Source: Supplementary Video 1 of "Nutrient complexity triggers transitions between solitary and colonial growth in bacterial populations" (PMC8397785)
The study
The authors grow the aquatic bacterium Caulobacter crescentus in microfluidic chambers fed with either the polysaccharide xylan or its constituent monosaccharide xylose, and follow the growth and movement of single cells by time-lapse microscopy. In this species, division gives a sessile stalked cell and a motile, flagellated swarmer cell.

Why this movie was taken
It is the representative chamber fed with xylan as the only carbon source; a companion movie shows xylose. Cells are wild-type strain CB15 expressing the fluorescent protein mKate2 constitutively, false coloured magenta, so the colour marks cell bodies and is not a reporter of activity. Single panel, fluorescence only. Chambers are 60 × 60 µm and 0.56 µm high, so cells are confined to a monolayer; they can attach to the glass, and medium enters by diffusion from a flow channel. 30 °C, xylan 0.05%. One image every 8 min; the printed clock runs from 0 h to 17 h. No scale bar is visible in the frames supplied.

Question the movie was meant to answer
How do the number, position and spacing of cells change over time on xylan, and what do cells do after they divide?

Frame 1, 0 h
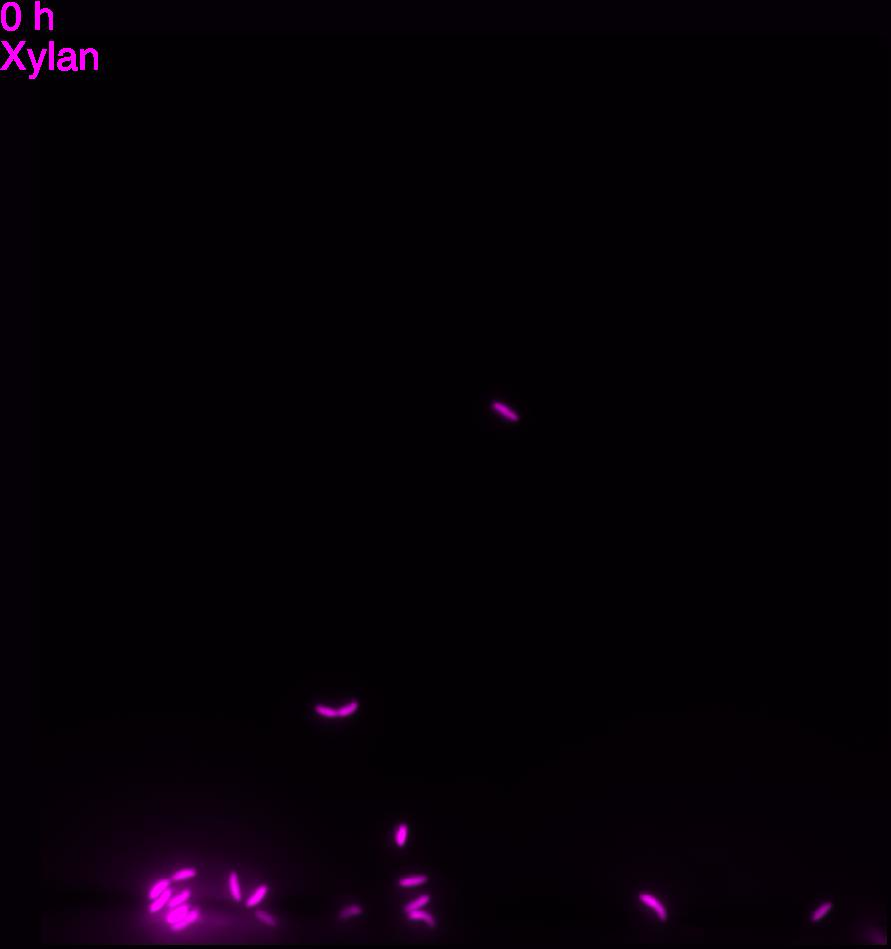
Each Caulobacter cell here must turn a polymer too large to import whole into usable sugar. In bacteria generally, secreted or surface-bound enzymes cut xylan into short oligomers and xylose, which cells take up, but some product can diffuse away to neighbours. A nearby cell may therefore be a helper, sharing released sugar, or a competitor for it. The life cycle gives the population a choice of spacing: a stalked cell, typically anchored by its adhesive holdfast, can divide again soon, whereas its flagellated daughter can swim off and must become a stalked cell before replicating its DNA. The movie tests whether daughters on xylan stay beside their mothers or leave.

At the start the population is sparse, about twenty cells, and most sit along one edge of the chamber. The densest group has roughly eight closely packed cells, others are in twos and threes, and one cell is alone mid-chamber. Growth is probably already under way: one long cell is pinched at its middle, as expected of a predivisional cell close to separating, although two daughters still touching would look similar. mKate2 fills the cell bodies, so neither stalks nor flagella show, and one frame cannot tell attached cells from swimmers or say whether the groups arose by division or by gathering.

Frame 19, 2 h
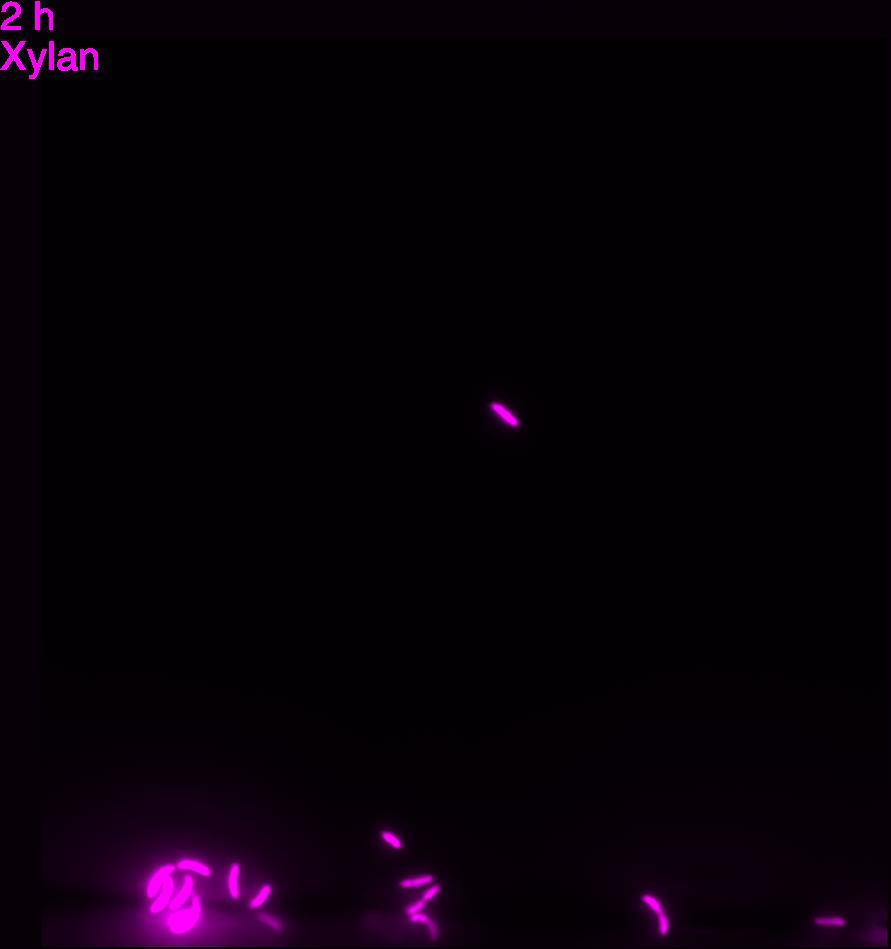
Attached cells are turning xylan carbon into new cell mass, but few divisions are complete, so the population has grown more in cell length than in number. The isolated mid-chamber cell has lengthened slightly without moving away, as have cells in the dense group. The curved cell farther along the edge has lengthened and now narrows at its middle, which suggests a division septum forming. In the small group, one cell now looks like two short cells end to end, either deeply constricted or just divided.

The cell just above that group swings to a new angle while one pole stays put, good evidence for tethering at that pole, probably by its holdfast.

Loosely held cells can be lost: the pinched cell was gone by the very next image, within eight minutes, too fast for growth or slow drift. Whether it swam or was carried off is unresolved. A dim cell near the edge instead fades to a faint blur that persists in place, so it may have tilted or moved out of focus rather than departed. The lone cell's growth suggests that close neighbours are not strictly required, although sugar could still diffuse from the groups.

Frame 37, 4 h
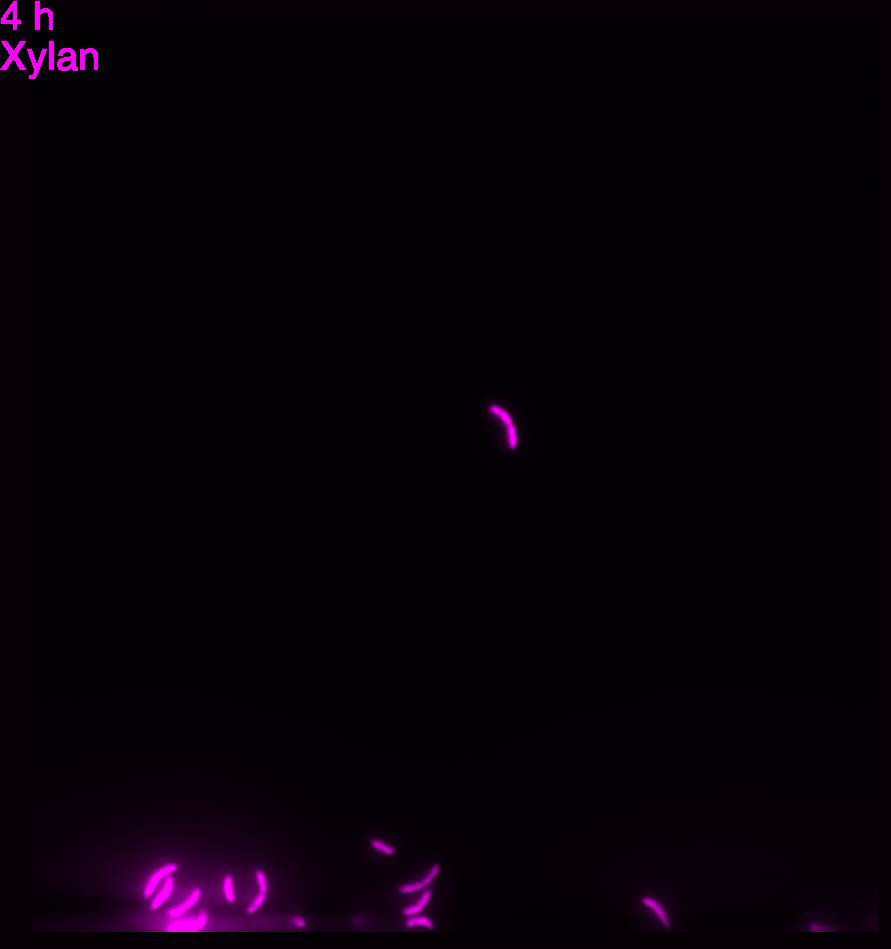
Divisions are now adding little to the local count, because newborn cells leave. The curved cell farther along the edge gives the clearest case: it separates into two touching halves, then the half nearer the edge vanishes within eight minutes, while the other half stays and regrows. This supports the earlier reading of a septum. The retained half is probably the stalked daughter, held by its holdfast, and the lost half a flagellated swarmer, though swimming itself is too fast to catch here. The deeply constricted cell in the small group does the same, losing its outer half in one step. Beside the dense group, an elongated cell likewise divides and becomes abruptly short.

The dense group also loses the long cells arching over its top, in that same eight-minute step, so closeness has not kept them there. Some apparent loss at the very edge is only drift out of view.

Growth continues in those that stay: the lone cell is now markedly longer and curved, and two edge cells have become long, seemingly constricted predivisional cells. The short cell above the small group barely grows, so growth is uneven, perhaps reflecting cell-cycle stage or sugar access.

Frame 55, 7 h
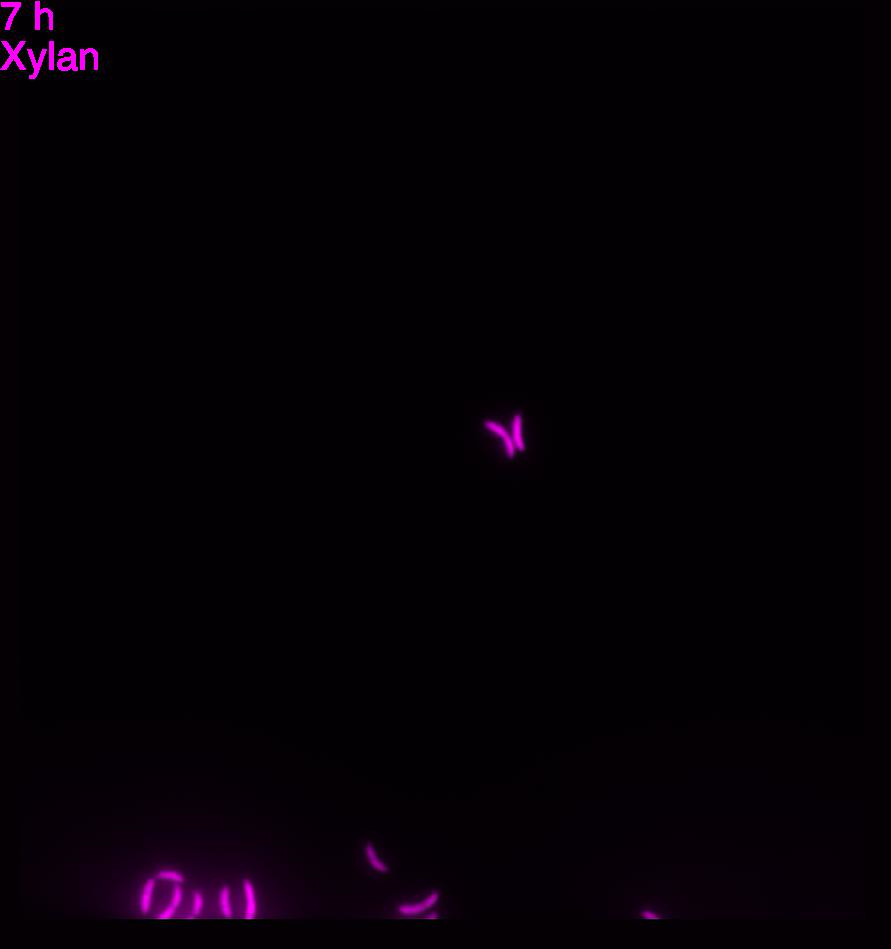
Most divisions still release a daughter, but the lone mid-chamber cell has now founded a pair. It pinches at its middle and separates into two short cells soon after 5 h. One daughter keeps the mother's position; within eight minutes the other has moved to its sibling's opposite pole, where it pivots for about an hour. Soon after 6 h it stands well clear of its sibling for one image, and in the next a cell lies alongside the sibling's first pole. That looks like a newborn that detached and returned, probably a weakly held swarmer exploring the glass with its pili, although a swap for another cell between images cannot be excluded. The growth of both members again shows that a large group is not required on xylan.

At the edge, release dominates. In a single eight-minute step soon after 5 h, two newly divided outer cells of the dense group and the outer half of a cell in the small group all vanish. Single cells then show up on open glass for one image each, as expected of swarmers pausing at the surface. A new pair in the dense group, formed from an arching cell, still touches at 7 h. The slow cell above the small group has lengthened while pivoting, so it was delayed rather than arrested. Drift hides some edge cells, but it cannot explain these abrupt losses.

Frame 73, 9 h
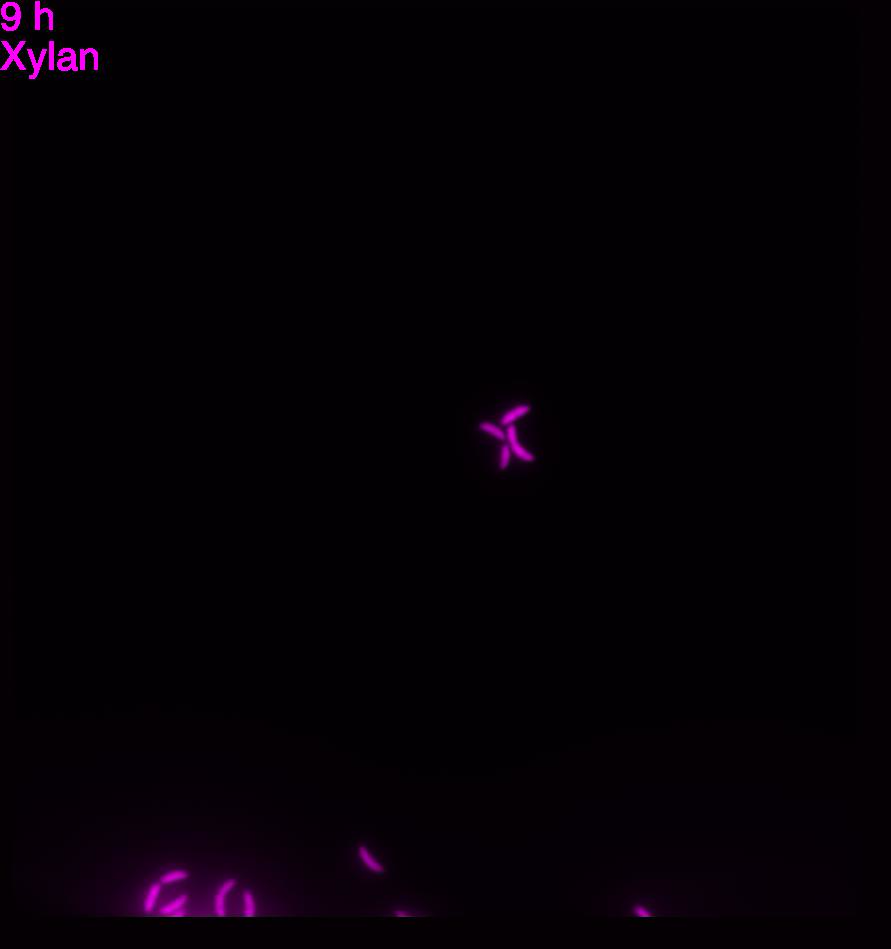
The mid-chamber microcolony is now growing by repeated division, doubling from two cells to four despite losing a newborn. Soon after 7 h, one member of the pair divides; its inner daughter slides past the sibling, lies just beyond its far pole for one image, then is gone eight minutes later, probably a swarmer leaving. The sibling then divides and its daughter stays, pivoting outward around the contact point. By 9 h the first cell has divided again, less than two hours after its first division, leaving a short daughter tucked beside it. Thus one lineage both releases and retains offspring, and its stalked cell probably re-enters division promptly.

The slow cell above the small group finally pinches into two at about 8 h; its outer daughter vanishes between two images, while the other keeps its place and regrows, supporting polar tethering.

The dense group keeps dividing without accumulating. The upper cell of the presumed retained pair shifts and disappears, and several more outer daughters are lost, two of them in the same eight-minute step, while the inner halves stay and lengthen again. An outer cell has since lengthened and now appears as two. Closeness to neighbours has therefore not been enough to hold daughters there.

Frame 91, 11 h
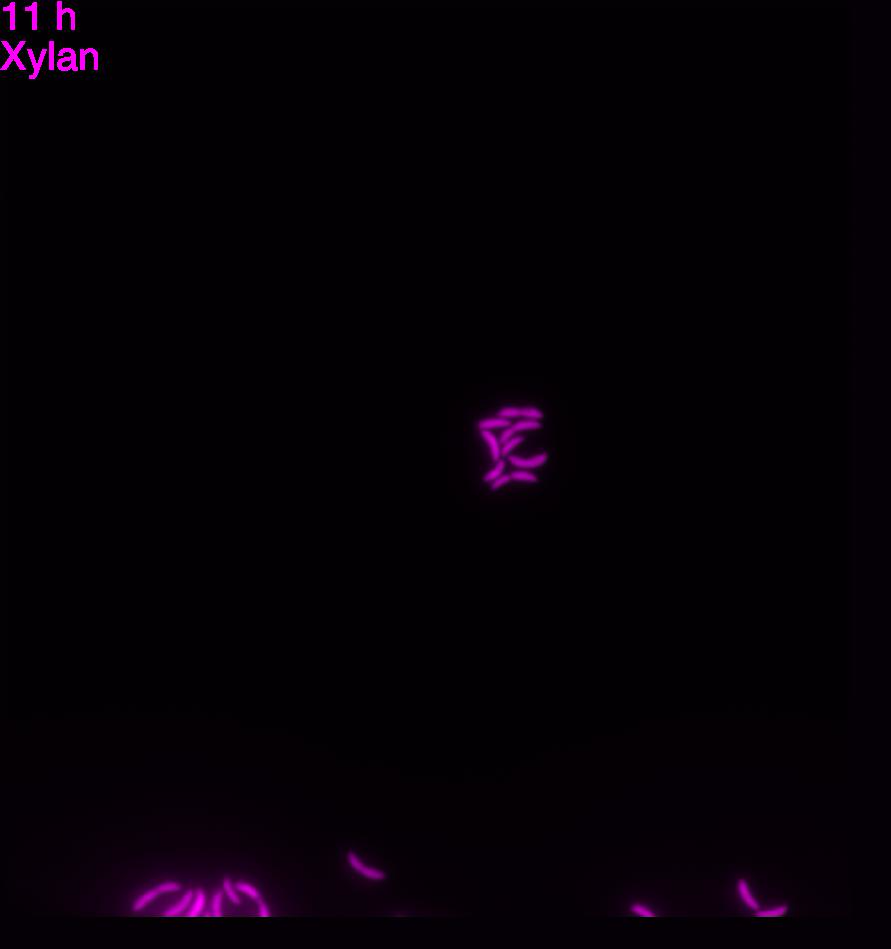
The mid-chamber microcolony has moved into net accumulation: nearly all its growth now stays local, taking it from four cells to about nine or ten in roughly two hours without an obvious departure. Its lowest cell swings outward, lengthens, then becomes two short cells end to end, and a pinched cell along the top is close to dividing. Retention may keep daughters among neighbours releasing xylan sugars; weaker motility or stronger adhesion would look the same.

The isolated cell above the edge group does the opposite. It lengthens, then abruptly loses its outer half around 10 h, while the inner half stays and regrows. This repeats its 8 h division, implying a stalked-cell cycle of about 1.7 h and a second probable swarmer released. The dense group also loses a daughter, after it stood just off its sibling for over half an hour.

Dispersers can also settle. A long cell lies alone on open glass for one image; eight minutes later it is gone and a cell of similar length has appeared near the far part of the edge, possibly the same one. It stays, lengthens and pinches into two touching cells. It was already too long for a newborn swarmer, so older cells move as well.

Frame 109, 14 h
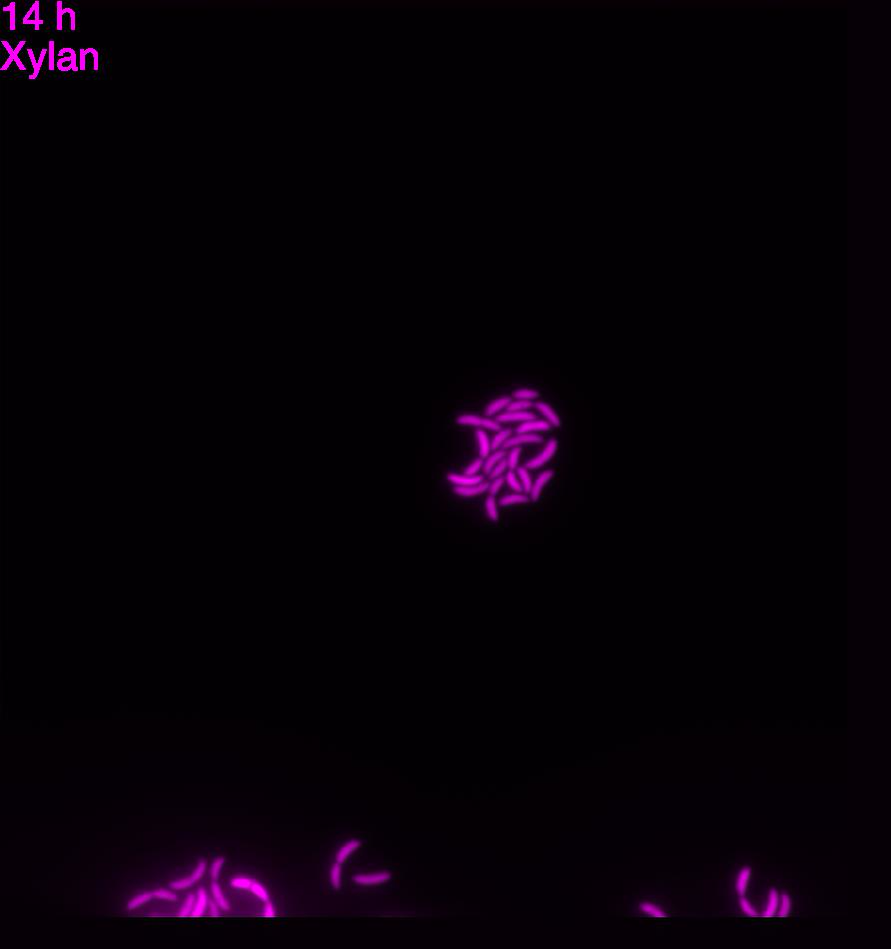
The mid-chamber microcolony now multiplies almost as fast as its cells divide, rising from about ten cells to roughly two dozen in under two and a half hours. Its covered area doubles about every 1.8 h, which fits a cycle just under two hours if nearly every daughter stays. Its open interior fills with short, newly divided cells while outer cells lengthen, pivot and splay outward. Growth inside and outside argues against severe local sugar depletion so far.

The isolated cell above the edge group keeps one daughter but not the next. It pinches at about 12 h, on its usual rhythm, and this time the daughter stays, swings about the contact point and lengthens. Soon after 13 h the original cell divides again, and its new inner half is gone within about 16 minutes. By 14 h the retained daughter is itself pinched into two touching cells. The original cell took a little over an hour to pinch again and its daughter about two, as expected if a swarmer must first become a stalked cell.

The far edge pair has become about four cells, so retention is not confined to the largest cluster. The dense edge group still sheds: one daughter creeps across its top and is lost, and another disappears just as a lone cell turns up nearby for a single image, probably that daughter leaving.

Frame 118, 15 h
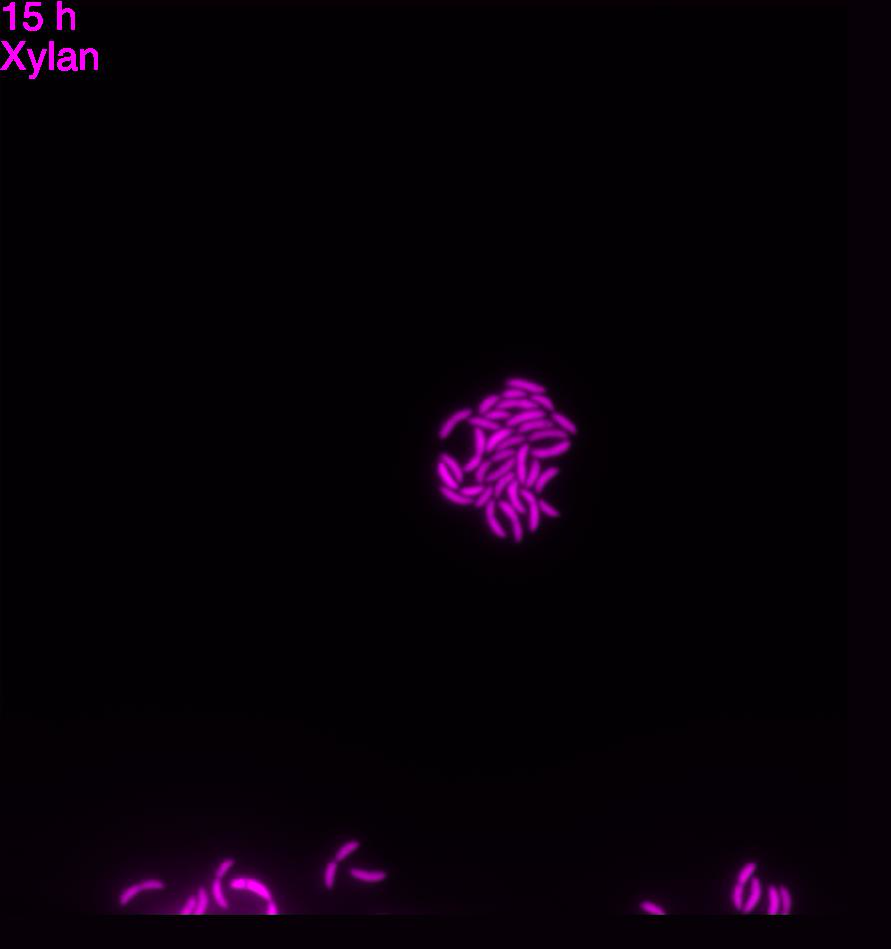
The mid-chamber microcolony is still keeping almost all of its offspring, rising from about two dozen cells to about thirty-four in just over an hour, close to the pace set by a cycle just under two hours. At its lower right margin a long cell splits, and the outer daughter pivots outward yet stays in contact. Other marginal cells lengthen and swing around one end, whereas upper cells pack side by side, probably aligned by growth in the confined monolayer. A gap persists at the other flank, bridged by a curved outer cell, so cohesion probably involves end-on adhesion as well as crowding.

Retention remains local rather than universal. The far edge group adds a cell by division: a long member splits and its inner half swings round to lie alongside its sibling. The dense edge group abruptly loses several outer cells early in the interval, too abruptly for drift alone. The isolated family is busy but does not grow in number. It loses one newborn half soon after 14 h; its original cell then divides and loses its inner half too; and its upper cell divides again by the end, restoring the count to three. Its cells are therefore dividing about as often as the microcolony's but releasing their daughters, so release rather than slow growth keeps this group small.

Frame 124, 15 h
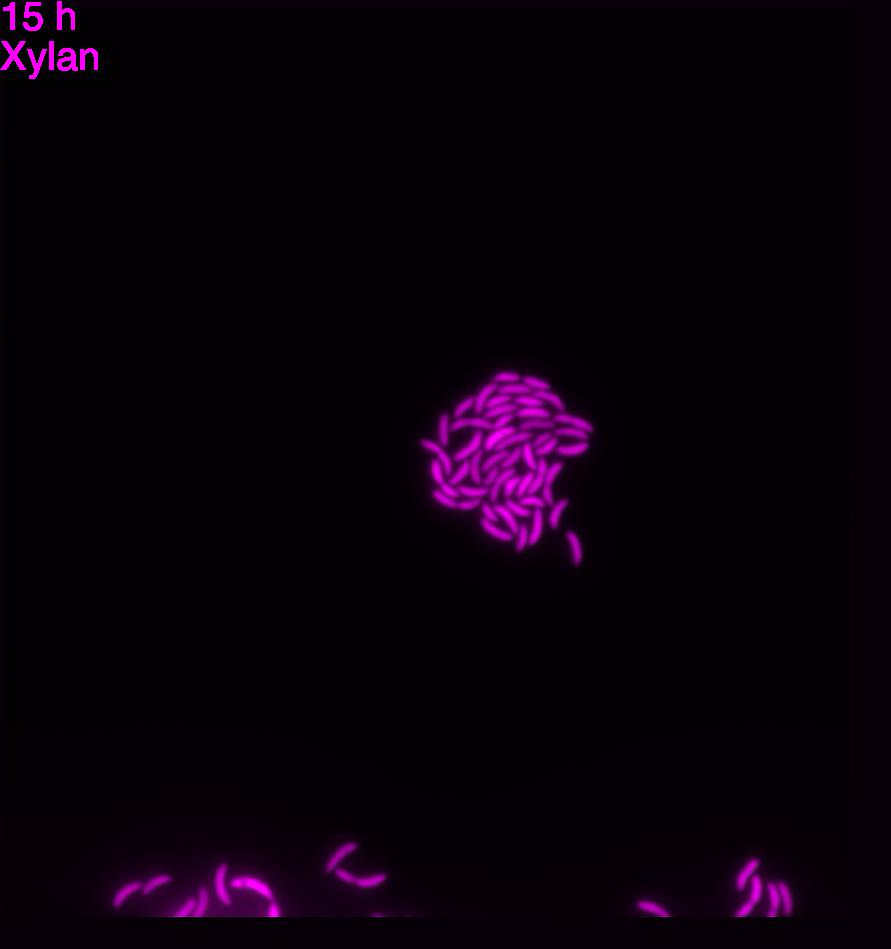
The chamber now shows free swimming itself, previously judged too fast to catch: a faint hollow arc, roughly two cell lengths across, appears just outside the mid-chamber microcolony, as expected if a flagellated cell curved near the glass during one exposure. A fainter streak near the edge in the same image is probably a second swimmer. A short cell had touched the colony's lower margin for one image just before and may be the arc's source. Eight minutes after the arc a sharply outlined cell lies there and stays, perhaps the same swimmer now held by its holdfast. It looks slightly longer than the short visitor, so the three cannot be linked with confidence, but cells can evidently join this group as well as be born into it.

Most growth still comes from retained division, with the microcolony rising from about thirty-four to roughly forty-five cells. The curved cell bridging the flank gap divides and both halves stay, while short cells help fill the space behind it.

Small groups keep releasing. The isolated family, the far edge group and the dense edge group each lose one newborn half within minutes of 15 h. Near the dense group, however, another long cell divides into two that remain, and the family's original cell has lengthened and pinched again.

